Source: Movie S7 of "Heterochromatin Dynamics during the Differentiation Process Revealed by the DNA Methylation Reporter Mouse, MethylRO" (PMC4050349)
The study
The authors made a knockin mouse, MethylRO, that expresses a red fluorescent methyl-CpG-binding probe (mCherry-MBD-NLS) from the ROSA26 locus, and use it to follow methylated DNA and heterochromatin in living cells.

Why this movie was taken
It follows the derivation of embryonic stem cells (ESCs) from an embryo carrying both MethylRO and an Oct4-EGFP knockin. According to the text, morula-stage embryos were placed on feeder cells in conventional ESC-derivation medium and imaged every 30 min for about 7 days; the exact stage at the first frame is not given for this movie. Layout: top left, transmitted light with both colours overlaid; top right, MBD probe alone (grey); bottom left, OCT4-EGFP alone (grey); bottom right, merge. Red is the MBD probe (nuclear, binds methylated DNA); green is OCT4-EGFP, used to label the pluripotent epiblast lineage. The printed clock (day:hour:minute) runs from 00:00 to 007:10:30. No scale is given.

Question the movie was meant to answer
Do the brightness and pattern of the MBD probe in nuclei change during ESC derivation, and if so, when and in which cells?

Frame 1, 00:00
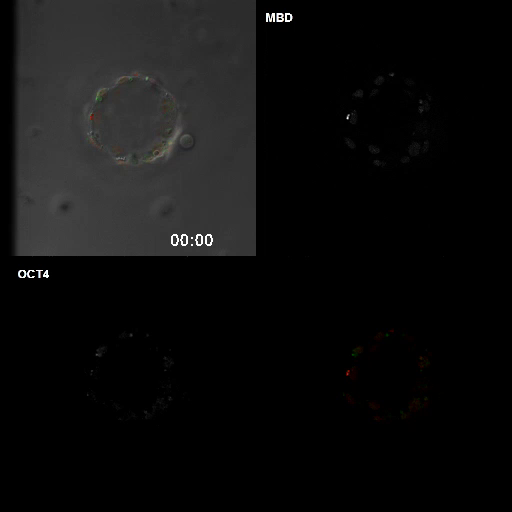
The embryo is already a blastocyst: a single thin layer of cells, mostly trophectoderm, surrounds a large fluid-filled cavity. In mouse blastocysts generally, trophectoderm pumps ions inward and water follows, while tight junctions hold the fluid in. The inner cell mass (ICM) sits against one part of the wall and gives rise to the OCT4-positive epiblast, the source of ESCs, and to primitive endoderm. On feeders, trophectoderm normally attaches and spreads, and the ICM grows out.

The MBD probe reports where methylated DNA lies in each nucleus, chiefly pericentromeric heterochromatin in mouse. Methylation is known to be near its lowest at the blastocyst stage and is rebuilt by de novo methyltransferases as epiblast matures, so the movie asks whether probe signal rises or reorganises, and in which lineage.

For now the wall nuclei carry dim, finely speckled probe, consistent with low methylation, although low probe expression would look the same. One very bright, compact pair of dots beside a wall nucleus is probably condensed chromatin from a dying cell or polar body. OCT4-EGFP is faint and granular around the wall, perhaps residual reporter or autofluorescence, and no compact OCT4-bright ICM is evident; the thicker wall near the small round body may be its edge, or it may lie outside this plane.

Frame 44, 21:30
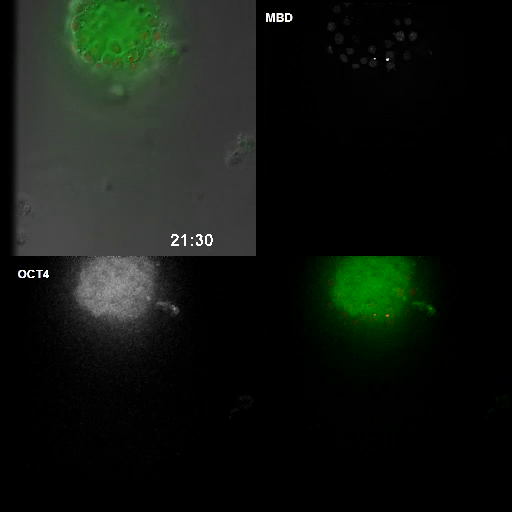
The blastocyst collapses once and re-expands over these 21 hours, while a strong OCT4-EGFP glow builds up across its cavity area. The glow is barely above background until about 11:00, then climbs steeply to 18:00. By 19:00 the embryo has shrunk, its wall cells have crowded inward and the glow has fallen to roughly a quarter; by 21:30 the cavity is open again and the glow is brighter than before. Cultured mouse blastocysts are known to collapse as they expand [PMC12043133].

A fall and recovery within three hours is too quick for *Oct4* switching off and on, so the signal probably depends on the depth or clarity of the cavity. EGFP leaked into the fluid or light from an out-of-focus ICM would fit, and a shifted plane may add to the dip. The glow resolves no individual cells, so I cannot assign it to a lineage.

More, rounder nuclei line the wall, suggesting proliferation or a changed plane. Their MBD probe stays dim and speckled, so no clear heterochromatin change accompanies the glow. The few intense probe dots probably mark dying cells, and the ragged, EGFP-containing material beside the wall may be extruded cells. The embryo moves without spreading, so firm attachment has not begun.

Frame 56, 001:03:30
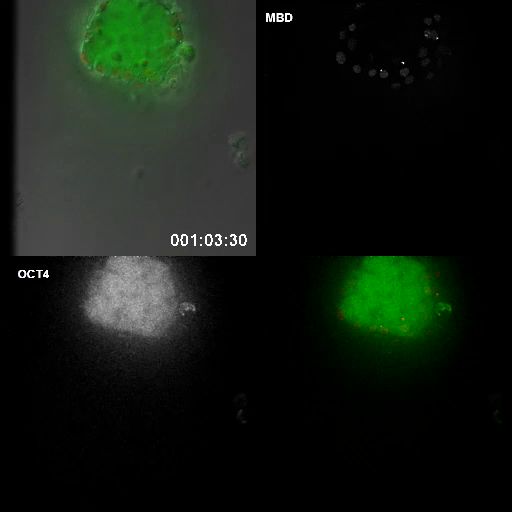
The blastocyst is expanding, and its wall may be starting to loosen on one side. The embryo widens modestly and becomes more angular as its nuclei space out into a clearer ring, consistent with continued fluid pumping stretching the trophectoderm, though a changed focal plane could contribute. Along the lower wall, a lobed fringe and a few nuclei now extend beyond the OCT4-EGFP glow. These may be trophectoderm cells beginning to spread, but blebbing or dying cells could look similar.

OCT4-EGFP rises until about 23:30, then levels off. It fills the area inside the wall almost evenly, where the MBD probe shows no clear nuclei, so in-plane epiblast is unlikely to be its source. EGFP in the cavity fluid or out-of-focus ICM remains possible.

The extruded material rounds up by 22:30, with EGFP becoming patchy, as in a dying cell. Another intense probe dot appears by 001:01:30, perhaps condensed chromatin. Other wall nuclei stay dim and speckled, giving no evidence of remethylation.

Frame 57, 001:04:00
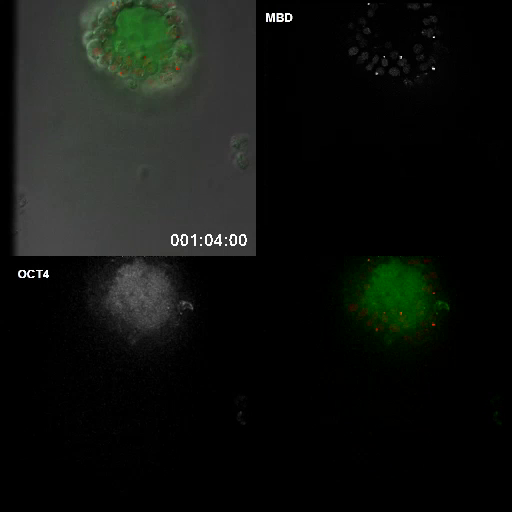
The blastocyst has probably partly collapsed again, as it did near 18:30, this time starting within a single 30-minute interval. The thin, stretched wall becomes a thick band of rounded, bulging cells around a smaller cavity, and its nuclei crowd inward, several deep along the lower side. Mouse blastocysts often do this when tight junctions briefly leak, letting fluid escape so that trophectoderm recoils. Proliferation is too slow to explain it, though a shifted focal plane could add to the effect.

OCT4-EGFP roughly halves and its sharp edge blurs. Falling *Oct4* transcription is unlikely to act this fast, and the previous collapse dimmed the glow in the same way before it recovered. The glow therefore follows cavity size. Loss of EGFP-containing fluid, a shallower cavity or an ICM moved out of focus would all fit, and one collapse more does not separate them.

Rounding cells make my earlier suggestion of trophectoderm spreading less likely. More intense MBD dots are visible, perhaps from dying cells. The other nuclei remain dim and speckled; their slight brightening could come from crowding or focus, so there is still no clear sign of remethylation.

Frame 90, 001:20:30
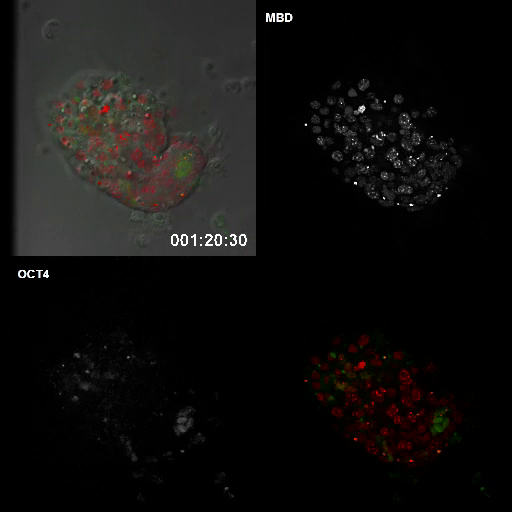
The blastocyst loses its cavity and becomes a solid mass, with a smooth-surfaced, compact lobe bulging from one end by 001:18:00. The lobe is probably ICM-derived outgrowth, while the looser, blebbing cells opposite are probably trophectoderm, some of them dying.

The cavity glow rebounds briefly near 001:05:30, then fades as the cavity closes. At 001:09:30 a weakly OCT4-EGFP-positive cluster with bright MBD foci lies against the wall; it is the first plausible in-plane ICM. It later breaks into patches, and by 001:20:30 a brighter OCT4-EGFP group appears inside the lobe, perhaps surviving epiblast.

This is the first clear change in MBD signal, and it is embryo-wide. Typical nuclear brightness rises three- to fourfold between 001:03:30 and 001:10:30, wall nuclei included, then holds steady. Many central nuclei also show several distinct foci, probably chromocentres. Remethylation, probe accumulation or heterochromatin clustering would fit, though a flatter embryo or changed focus could contribute. Because most of these nuclei lack obvious OCT4-EGFP, the change is not epiblast-specific. One persistently intense, clumped nucleus is probably pyknotic.

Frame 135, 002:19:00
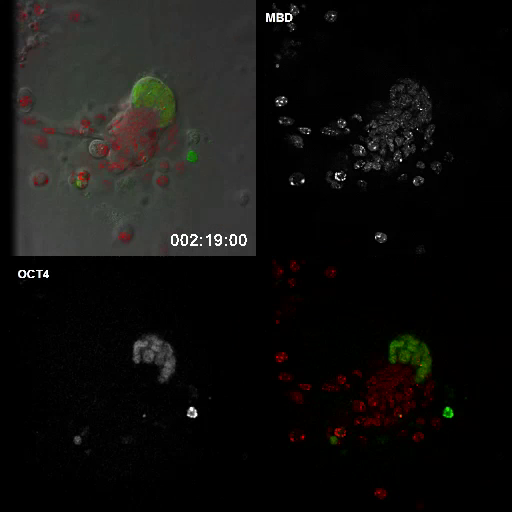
The embryo is sorting into three populations, and a growing OCT4-EGFP-positive group is now a plausible epiblast. From a few cells inside the lobe, it brightens and enlarges into a smooth cap at the tip, probably through proliferation and stronger *Oct4* reporter activity. Beneath it lies compact OCT4-negative tissue, perhaps polar-trophectoderm-derived or primitive endoderm; the arrangement recalls an early egg cylinder, but no marker confirms this.

Between about 002:04:00 and 002:11:30, the lobe pulls away from the loose cells, leaving a trail of scattered, partly elongated ones. These may be migrating trophoblast or parietal endoderm, although isolated, intense EGFP spheres are probably dying cells. At 002:17:30 the field is repositioned and much of the loose mass passes out of view, so its disappearance here is not evidence of death.

The MBD contrast now follows cell population. At 002:12:30 loose OCT4-negative nuclei are about 40% brighter than those of the cap and compact tissue and carry larger, brighter foci. This suggests chromocentre clustering outside the epiblast, but not necessarily higher methylation: probe level and light loss in dense tissue also matter, and mouse extraembryonic cells stay globally hypomethylated [PMC3692478].

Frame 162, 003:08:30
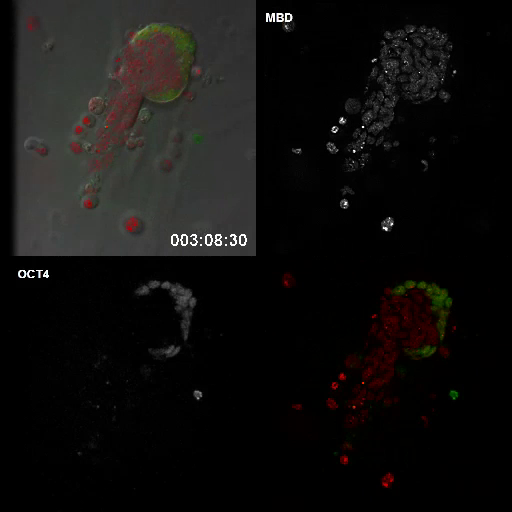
The embryo is reorganising into a bulb on a stalk, and the OCT4-EGFP cap thins into a surface layer around an OCT4-negative core. From about 002:23:30 OCT4-negative cells fill the space beneath the cap, and by 003:06:00 the positive cells form an arc mostly one cell thick, some flattening along the flank. Core growth probably stretches this layer. Inner cells may also have lost reporter expression, and EGFP light loss in deep tissue could exaggerate the boundary.

My epiblast assignment for the cap is now less secure: a flattened outer sheet also resembles primitive or visceral endoderm, which can retain some OCT4 early on. Without lineage markers, the core could be differentiating epiblast or extraembryonic tissue.

Compact OCT4-negative tissue narrows into the stalk as most of the scattered trail disappears, through death, detachment or leaving the plane. Core, stalk and OCT4-positive nuclei mostly keep dim, fine MBD speckles; intense foci persist in loose, rounded cells, some probably dying. OCT4 status therefore does not by itself predict MBD pattern.

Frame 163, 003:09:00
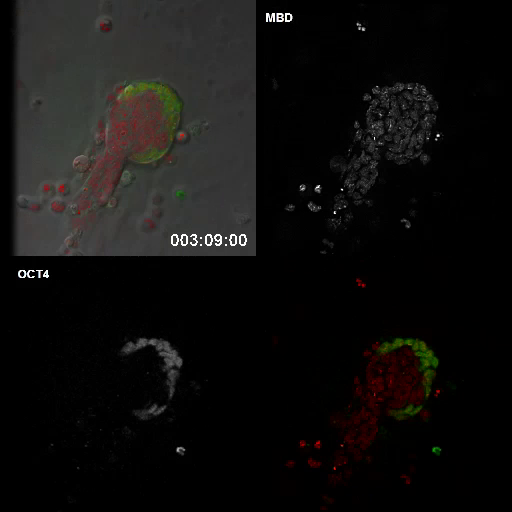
The outgrowth is essentially unchanged over these 30 minutes. The bulb, stalk, most neighbouring loose cells and the detached OCT4-EGFP-positive cell all shift together by about the same amount, so the field was probably repositioned and the tissue did not migrate. The intense-MBD cell beyond the stalk has therefore probably left the view rather than died, and the one now above the bulb has probably just entered it.

The OCT4-EGFP-positive cells keep their arc around the OCT4-negative core, still rounder at the tip and flatter along the flank, with no evident spread or loss of the reporter. Core nuclei show slightly crisper MBD speckles, and many look elongated and closely packed, perhaps an epithelial arrangement. A small focus change could explain the crispness, so I see no evidence of heterochromatin reorganisation. Intense, clumped foci remain mainly in loose cells, keeping the earlier contrast between populations.

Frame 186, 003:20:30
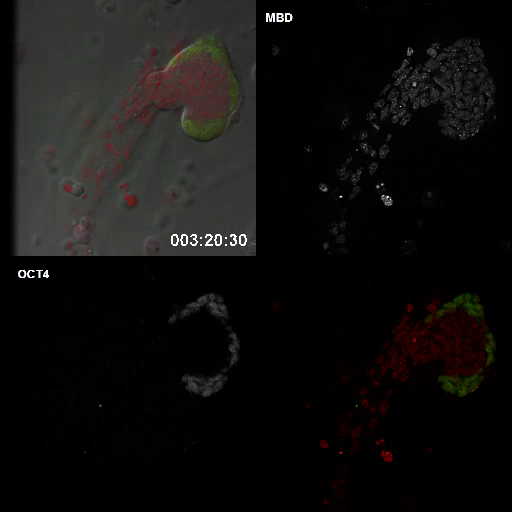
The outgrowth becomes a mushroom-shaped bulb as its stalk disperses into separate cells. The bulb moves away from the detached OCT4-EGFP-positive cell, which stays almost in place until 003:18:30, so this is real displacement. From 003:13:00 the stalk thins into spaced, often elongated cells, probably migrating on the feeders or left behind as the bulb advances. By 003:15:00 one side of the bulb overhangs the stalk, and the notch then deepens, perhaps through uneven growth or tissue tension.

OCT4-EGFP-positive cells remain at the surface but redistribute: by 003:18:30 they are several deep at the two ends of the arc and thin along the middle. This weakens my simple flattened-sheet reading but does not settle their lineage. The detached cell dims without leaving its place and is below detection by 003:20:30, through death, reporter loss or a focus change.

MBD stays finely speckled in both core and OCT4-positive nuclei. Trail nuclei show somewhat clearer foci, although flatter, separated cells would also image better; the brightest clumped foci remain in loose, rounded cells.

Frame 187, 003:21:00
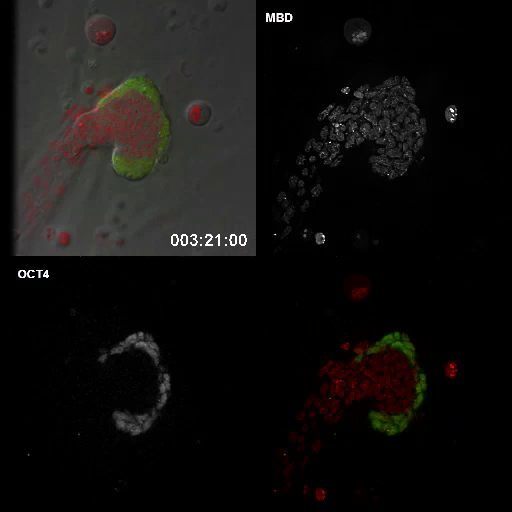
The outgrowth itself barely changes in these 30 minutes. The bulb, its trail and the intensely MBD-labelled loose cell beside the trail all shift together by nearly the same amount, so the field was probably repositioned again and this is not migration.

The OCT4-EGFP-positive cells keep their arc, with no visible gain or loss of reporter. They are now resolved more clearly, lying about two deep at the upper end, clustered at the lower lobe and about one cell thick between. MBD speckles look crisper in bulb and trail nuclei alike, which a small focus change would explain, so I infer no chromatin change.

The shift brings two large, rounded, isolated cells into view. They carry the probe, so they are probably embryo-derived, perhaps shed trophoblast or endoderm. One has several large, intense foci in a compact nucleus. The other has clumped signal plus diffuse probe through the cell, suggesting nuclear-envelope breakdown, from death or possibly mitosis. Both lack obvious OCT4-EGFP, extending the link between bright foci and loose cells.

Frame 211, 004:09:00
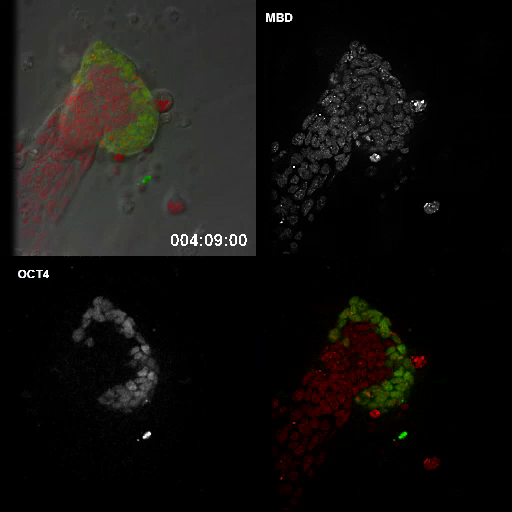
The OCT4-negative stalk is rebuilding, and the OCT4-EGFP-positive layer is thickening. The sparse trail becomes a broad, multicellular band continuous with the core, with elongated cells aligned along it, so my picture of a stalk simply dispersing was too one-sided. Proliferation over 12 hours plus flattening onto the feeders could explain this, though migration or focus may contribute.

OCT4-EGFP-positive cells still cap the core, but their arc becomes several cells deep in the lower lobe, with rounder nuclei of uneven brightness, and its upper end tapers to a point. This favours growing, loosening clusters over a stretched sheet; lineage stays unresolved.

The large cell's clumped MBD signal turns diffuse by 004:01:00–004:03:00 and vanishes by 004:05:00, favouring death over mitosis. The other loose, bright-focus cell meets the bulb's edge. The detached OCT4-EGFP-positive cell that had faded is faintly visible again from the start of this interval and shrinks to a compact, intensely EGFP-positive body nearer the bulb, probably its dying remains.

A few cap nuclei now show brighter MBD spots, but most OCT4-positive and core nuclei remain finely speckled, so there is no convincing epiblast-wide chromatin change.

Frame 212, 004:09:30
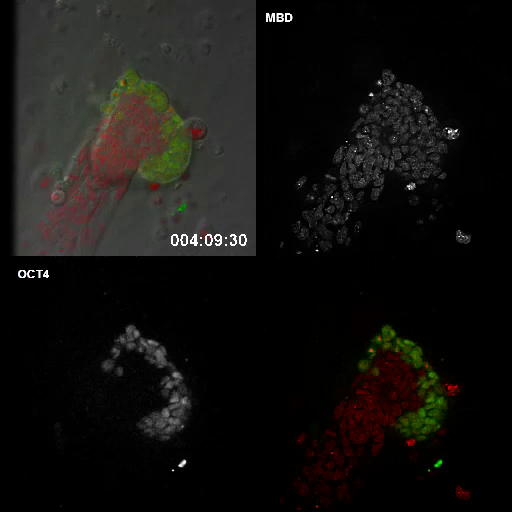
The outgrowth stays essentially the same over these 30 minutes. The bulb, stalk, loose bright-MBD cells and EGFP-positive debris all shift together by nearly the same amount, so the field was probably repositioned once more and the tissue did not migrate.

OCT4-EGFP-positive cells keep their arc around the negative core, with the tapered upper end, the multilayered lower lobe and the few separate positive cells on the far flank all still present. The reporter shows no clear gain or loss, so both populations are holding their identities over this interval.

The brighter MBD spots in the lower lobe are no longer evident, while two intense spots stand out at the edge of the upper cap. Such rapid switching fits a slightly different focal plane, or small condensed fragments from dying cells, better than remethylation. The brighter cap spots in my last note are therefore weak evidence of chromatin change; most OCT4-positive and core nuclei remain finely speckled.

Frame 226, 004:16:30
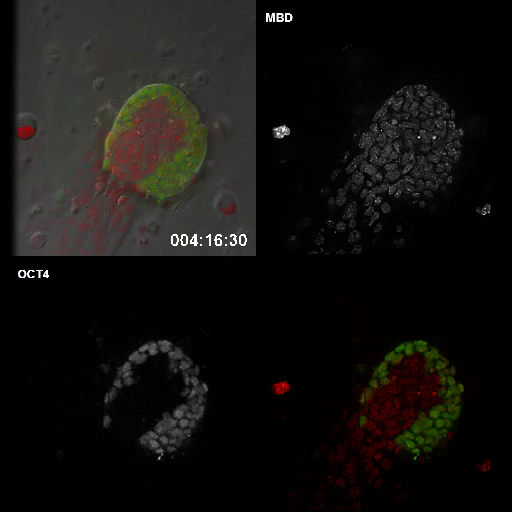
The OCT4-EGFP-positive cells are forming a nearly continuous layer around the OCT4-negative core, as the bulb rounds from an angular, pointed mass into a smooth ovoid. The tapered tip is absorbed by 004:12:00. On the far flank, scattered positive cells give way to a thin line of flattened cells that lengthens toward the stalk through 004:14:00, leaving a gap mainly where core and stalk join. Cell spreading and cohesive rounding probably drive this, since it outpaces what division alone would achieve, though bulb rotation could bring existing cells into plane. My "loosening clusters" reading now looks wrong for the upper arc. The lower lobe stays several cells deep, unlike a simple endodermal sheet, so lineage remains open.

The stalk again thins into spaced cells. The two intense-MBD cells near the bulb disappear, by death or leaving the plane, and the EGFP-positive debris dwindles to specks at the bulb's edge.

MBD stays finely speckled in both shell and core; a few bright core spots may be condensed fragments. Layer reorganisation therefore proceeds without visible heterochromatin change.

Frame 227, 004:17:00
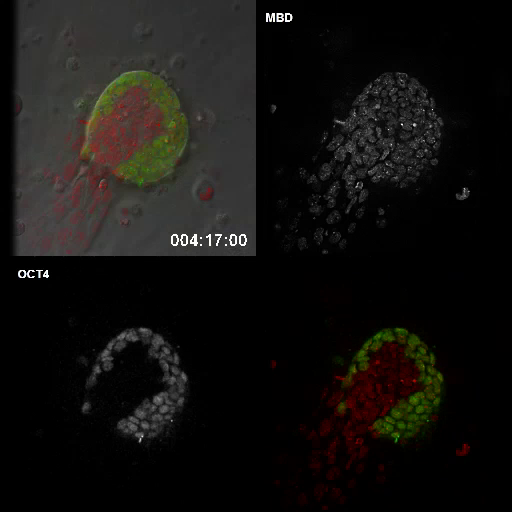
The outgrowth holds its organisation over these 30 minutes. The bulb, the trail cells and the loose bright-MBD cell beyond the lower lobe all shift together, so the field was probably repositioned again. The other loose bright-MBD cell is now cut off by the edge of the view, so its apparent shrinkage is not evidence of death.

OCT4-EGFP-positive cells keep their nearly continuous layer around the negative core, with a multilayered lower lobe and a thin far flank ending in one slightly separate cell. Neither population gains or loses reporter appreciably.

A thin, intense MBD rod appears at the flank beside the stalk, without obvious OCT4-EGFP. It could be a metaphase plate seen edge-on, since condensed chromosomes concentrate the probe, but a chromatin fragment would look similar. The remaining loose cell's clumped MBD now forms a crescent, which could be dying chromatin or simply a rotated nucleus.

Shell and core nuclei remain finely speckled, with slight crispness attributable to focus, so there is no sign of broad heterochromatin change.

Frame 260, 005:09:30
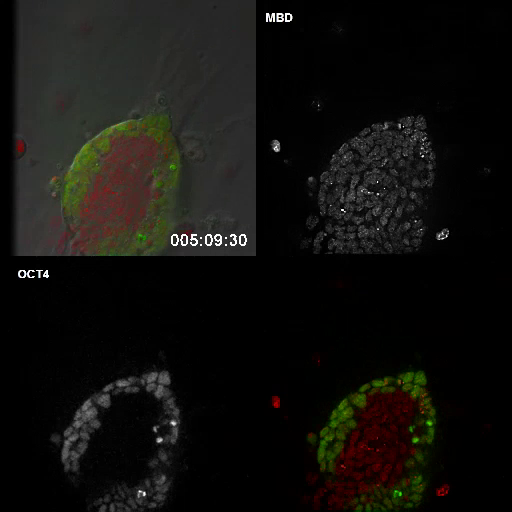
The outgrowth is growing, and its OCT4-EGFP-positive shell is being remodelled unevenly. The bulb becomes larger and longer as both shell and core gain nuclei, so proliferation probably drives this, with flattening or a changed plane contributing. The flank beside the stalk, a thin line at 004:17:00, thickens to two or three cells by 005:09:30, which argues further against a simple flattened endodermal sheet. From 005:07:00 the upper end draws into a point next to thin strands in the surrounding culture, perhaps through adhesion and traction.

The opposite flank thins and develops gaps. Compact, intensely EGFP-positive bodies persist there from 004:22:30, and bright MBD spots cluster nearby by 005:09:30, so local cell death is likely. Similar spots beside a small dark gap in the core may be early cavitation, but could also be scattered dying cells.

Most shell and core nuclei stay finely speckled, giving no general heterochromatin change. The MBD rod is already gone by 004:17:30. So brief an appearance suits either a metaphase plate or a drifting fragment, and leaves mitosis unproven. The stalk has largely left the view, so its fate is unknown.

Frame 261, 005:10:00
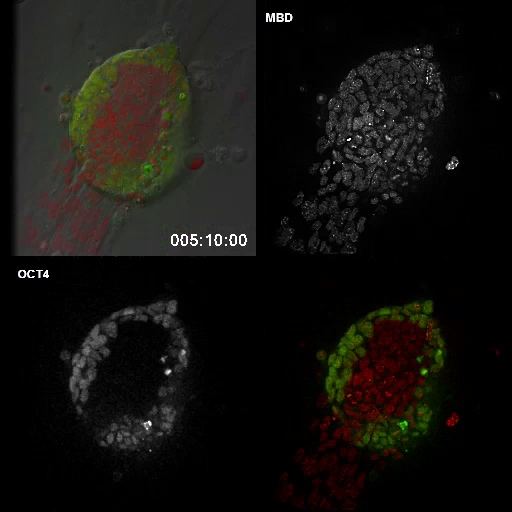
The outgrowth keeps its organisation, and its OCT4-negative stalk proves to have survived. The bulb, its EGFP-positive bodies and the loose bright-MBD cell beyond the lower flank shift together, so the field was probably repositioned. This reveals a broad trail of separated, partly elongated cells joining the core through an OCT4-negative gap in the shell. These could be spreading trophoblast or endoderm, but no marker distinguishes them.

OCT4-EGFP-positive cells line most of the bulb and form a multilayered lower lobe, with a few OCT4-negative nuclei just outside it. The reporter boundary around the core stays sharp, so both populations are holding their states.

Several stalk nuclei look larger, with more distinct MBD foci, while most shell and core nuclei remain finely speckled. Chromocentre clustering outside the pluripotent layer would fit, although flatter cells also image more clearly. The core's dark gap is no longer evident, weakening my cavitation suggestion; clustered MBD spots and EGFP-bright bodies persist on the flank, consistent with local death.

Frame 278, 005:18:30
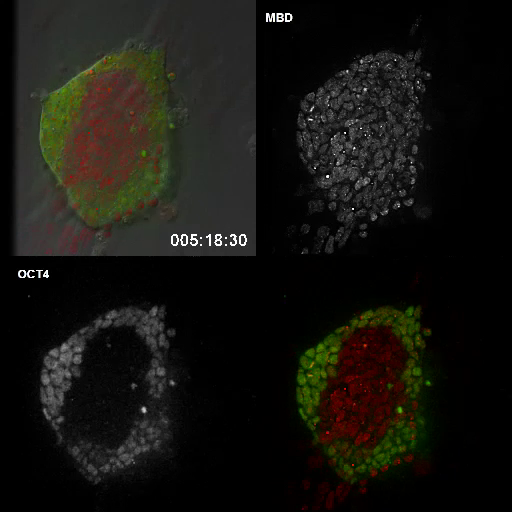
The OCT4-EGFP-positive population is expanding around the core, and the outgrowth becomes larger and more angular. The flank nearest the stalk thickens to about three or four cells and pushes out into a corner from about 005:14:00. The lower lobe lengthens toward the stalk, nearly closing the gap in the shell. Proliferation probably drives this, with local adhesion to feeders pulling out the corners. Short, intense MBD bars appear at different places in the thick, OCT4-positive flank at 005:17:30 and 005:18:30. Brief bars like these suit metaphase plates in dividing cells, though no separation is seen.

The opposite flank gains cells at its upper end. EGFP-bright bodies persist there. Another appears in the lower lobe by 005:14:30, moves out to the lobe's edge while brightening, and is gone by 005:17:30, as a dying cell being extruded would be. The loose bright-MBD cell turns diffuse, then fades, also consistent with death.

Rounded OCT4-negative nuclei now line the lower lobe's outer edge; they could be endoderm or stalk cells. Scattered bright core dots suggest condensed fragments, while most shell and core nuclei stay finely speckled, so OCT4-positive growth brings no visible heterochromatin change.

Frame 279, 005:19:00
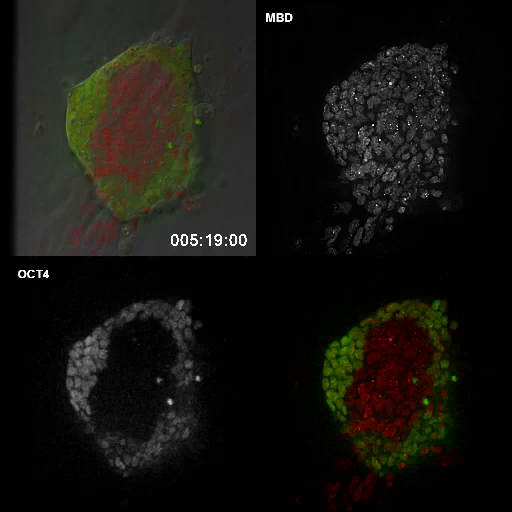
The outgrowth keeps its organisation over these 30 minutes. The bulb, the stalk cells and the three EGFP-bright bodies at the far flank all shift together by nearly the same amount, so the field was probably repositioned again and the tissue did not migrate.

OCT4-EGFP-positive cells remain thickest on the flank nearest the stalk and sparser on the opposite side, and the core stays negative. The lower lobe looks patchier, with OCT4-negative nuclei among its positive cells, but a slightly different plane could explain this better than rapid reporter loss.

The intense MBD bar in the thick flank is no longer evident. A metaphase plate could have moved into anaphase in this time, but no paired daughter plates are clear, so mitosis remains unproven. Several bright core spots also change, which again fits a small focus shift or moving condensed fragments. Stalk nuclei and some along the far flank show distinct foci, while most shell and core nuclei stay finely speckled, giving no sign of broad heterochromatin change.

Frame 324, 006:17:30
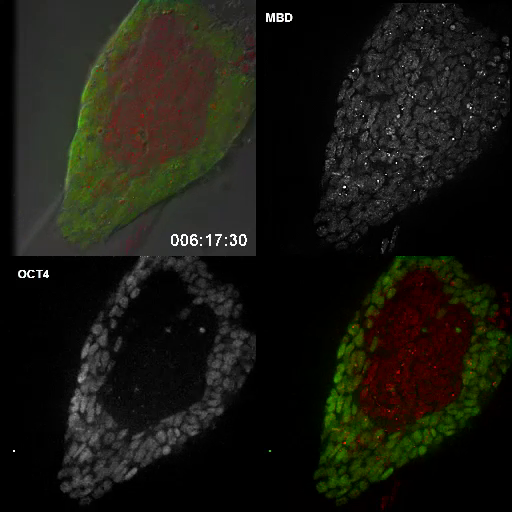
The OCT4-EGFP-positive cells are expanding into a complete, multilayered shell that encloses the OCT4-negative core in this plane. The flank corner grows into a lobe by 006:02:30, and the shell closes across the stalk junction by about 006:06:00. The lobe then extends into a broad tip many cells deep. The area of OCT4-positive tissue in view roughly doubles by 006:15:00, which suggests proliferation of a pluripotent, ESC-like population, though the reporter alone does not prove this. Elongated nuclei along the flank and a thin strand at the tip suggest adhesion and traction stretch the mass. From about 006:15:00 the mass begins to move away from the tip's side while debris beside it stays put, so the tissue itself is moving.

From 006:02:30 a short row of positive cells projects into the core beside an EGFP-bright body. Their detection there weakens my idea that light loss creates the boundary, favouring truly OCT4-negative core cells.

Only a few elongated stalk cells remain visible outside the shell, while loose cells with bright MBD foci gather beyond the opposite flank. Shell and core nuclei stay finely speckled; scattered intense dots may be condensed fragments. Expansion thus brings no clear shell-wide heterochromatin change.

